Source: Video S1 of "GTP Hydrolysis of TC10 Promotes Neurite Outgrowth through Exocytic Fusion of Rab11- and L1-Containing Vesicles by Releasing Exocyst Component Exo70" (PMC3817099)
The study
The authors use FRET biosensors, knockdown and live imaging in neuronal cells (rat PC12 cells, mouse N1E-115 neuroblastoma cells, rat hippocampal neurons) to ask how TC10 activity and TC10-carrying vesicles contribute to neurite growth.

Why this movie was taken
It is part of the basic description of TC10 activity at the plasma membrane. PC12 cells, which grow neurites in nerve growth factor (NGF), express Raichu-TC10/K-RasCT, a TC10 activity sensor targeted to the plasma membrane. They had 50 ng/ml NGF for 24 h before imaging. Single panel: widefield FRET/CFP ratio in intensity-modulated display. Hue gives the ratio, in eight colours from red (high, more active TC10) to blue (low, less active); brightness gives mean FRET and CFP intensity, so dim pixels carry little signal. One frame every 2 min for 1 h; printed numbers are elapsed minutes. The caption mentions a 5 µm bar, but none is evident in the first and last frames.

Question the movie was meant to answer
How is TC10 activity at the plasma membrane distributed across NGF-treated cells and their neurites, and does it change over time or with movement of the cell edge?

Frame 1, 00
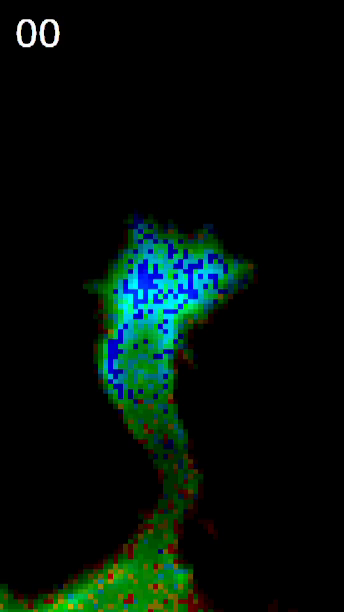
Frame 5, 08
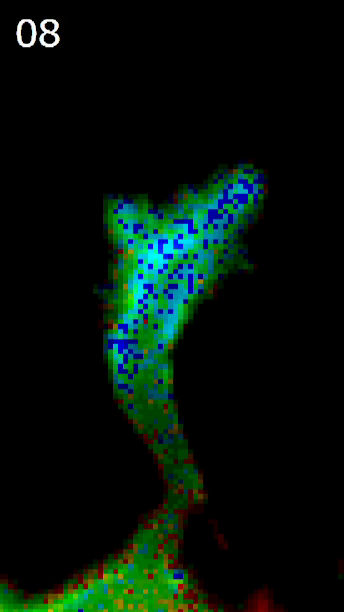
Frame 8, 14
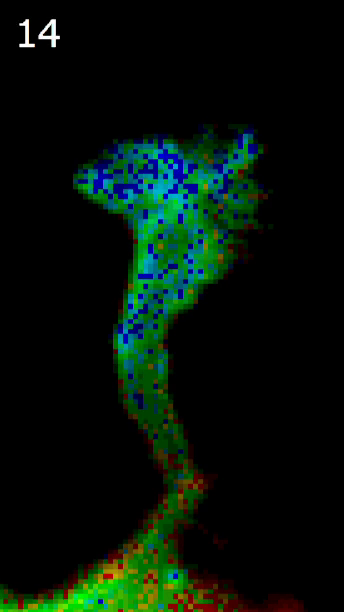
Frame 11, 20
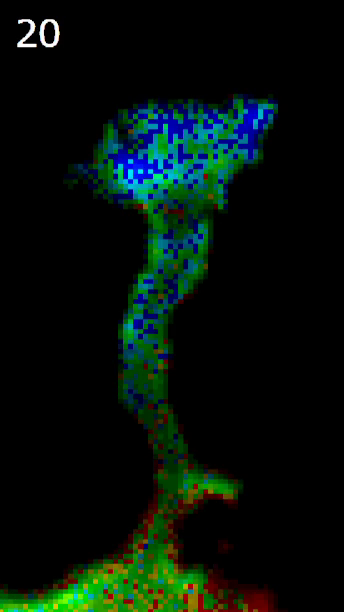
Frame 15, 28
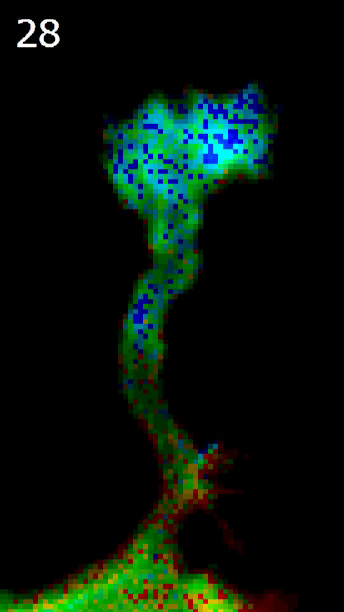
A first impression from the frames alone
A low-TC10 patch stays fixed in the shaft after the growth cone leaves it. Seen: at clock 00 a low-ratio patch lies along the outer edge of the swollen neurite just behind the cone. The cone moves on and the neck thins, but a low patch remains at nearly the same place through 14, 28, 44 and 60. It shrinks to a compact spot on a bend or swelling, with intermediate shaft on both sides. Established: a K-Ras-tailed sensor diffuses in the membrane and GTPases exchange over minutes, so a small contrast lasting an hour needs upkeep. Inference: it may be an anchored domain of GAP activity, a persistent vesicle-fusion site, an adhesion left by the cone, or a curvature-dependent domain. It would be a local memory of former growth-cone territory, not simply a tip-to-soma gradient.

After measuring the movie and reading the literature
Low-TC10 spot on neurite swelling, partly brightness
In one nerve process, a spot that reads low for the signalling protein TC10 stays on a rough swelling of the shaft for 36 minutes after the tip has moved on, but part of the signal follows the spot's brightness and a memory of the old tip is not shown.

Tests that cannot be run come first: no control sensor, no bleaching or exchange measurement, no adhesion, GAP or fusion marker, no raw channels, and no second neurite of this kind. Cause and mechanism are therefore untested, and everything below concerns one neurite.

The spot is real in the display. As the growth cone moves on, one level of the shaft stays blue-cyan, lower than the neck in front and the shaft behind in 19 of 19 frames from 24 to 60 min. The contrast is about 0.7 colour class, some 0.02 ratio units. The local minimum rules out a plain tip-to-soma gradient as the whole account.

Two parts of the first observation fail. Low pixels at 0 min are spread through cone and thick shaft and are diffuse at 10-20 min, so the spot is not shown to descend from the early streak. And the late spot lies in the centre of the shaft, not on its convex edge. With continuity lost, the memory reading is not supported.

The spot coincides with the brightest part of the shaft. In the paper's own DIC panels that level is a rough, spiky swelling at 36, 48 and 60 min (aligned by eye). Folded or thicker membrane carries more sensor, and brighter pixels read lower in 4 of 4 regions here and 36 of 36 frames of Video S2. Background and noise in thin regions can cause such a slope (PMC8418531), though biology could too.

How much is brightness? Matched over the wide range, a residual of -0.34 remains (interval -0.53 to -0.05), and -0.43 with edge distance matched. In the best-overlapping range it is -0.19 (-0.43 to 0.08), and against the neck alone -0.09. Slopes from soma and branch predict 20-40% of the contrast, the cone slope about 85%. Frame by frame, brightness contrast does not predict ratio contrast (r = 0.18). Equally bright side branch and soma read high. So brightness explains part, and whether it explains all is about even.

The source paper shows this spot in Fig 1A without describing it in the passages read, and counts shafts as stationary, high regions. If the residual is real, it is a further case of its rule that TC10 is low at active membrane, now on a shaft; the high, protruding side branch speaks against a simple form of that rule. A vesicle cluster has the wrong sign. Figs 2 and S1 add no spatial shaft data. A non-binding sensor or a membrane marker in the same neurite would decide.

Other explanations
1. Brightness or thickness bias only (about 45%): evidence as above, for and against.
2. Memory domain inherited from the growth cone (anchored GAP, adhesion, fusion site; about 5%). For: holds place at least 36 min. Against: no continuity at 10-20 min, not on the outer edge; a swelling gives a fixed place without it. No exchange measurement, adhesion, GAP or fusion marker exists here, so anchoring is untested.
3. Curvature domain (about 2%). Against: late spot is central.
4. Channel misregistration (about 2%). Would give opposite colours on opposite edges; at the late spot both edges are high and the centre low. The early left-right lean could be this.
5. Vesicle cluster (about 1%). The paper finds vesicles higher than plasma membrane: wrong sign, and the sensor is plasma-membrane targeted.
6. Plain tip-to-soma gradient. Explains the difference from proximal shaft but not the local minimum below the neck (19 of 19 frames).

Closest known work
PMC3817099 (opened) is nearest: same cell, low TC10 at protruding tips. What is left as new: a low spot on a stationary shaft swelling, which the paper pools with 'stationary' shafts.
PMC8418531 (opened): thin regions with background and noise errors give artificial ratio gradients; same kind of bias, but at cell edges and with other biosensors.
PMC5741660 (opened): growth-cone-like actin structures on neurite shafts, sensitive to Rho GTPase inhibitors; those travel at 2-3 um/min, this stays, and TC10 was not imaged.
PMC11617994 and PMC8445963 (abstracts only): TC10 and Exo70 in growth cones; TC10 FRET at invadopodia.
Searches for lasting shaft Rho GTPase patches or growth-cone remnants gave no match in titles and openings.

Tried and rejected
My first version called the spot mostly a brightness artefact (70%); the added matched tests do not carry that, and it is withdrawn. Single-component masks broke at the thin neck, replaced. A free patch search locked on the growth cone before about 14 min, so early continuity could not be tracked that way. First S2 analysis used a doubtful grid, replaced by a grid-free fit. The brightness-contrast correlation was run as a test of the artefact and came out against it. Matching above 110 to the proximal shaft had 6 pixels only and is not used. Raw FRET and CFP images are not available: about seven clipped, compressed colour classes remain, so background offset could not be fitted.

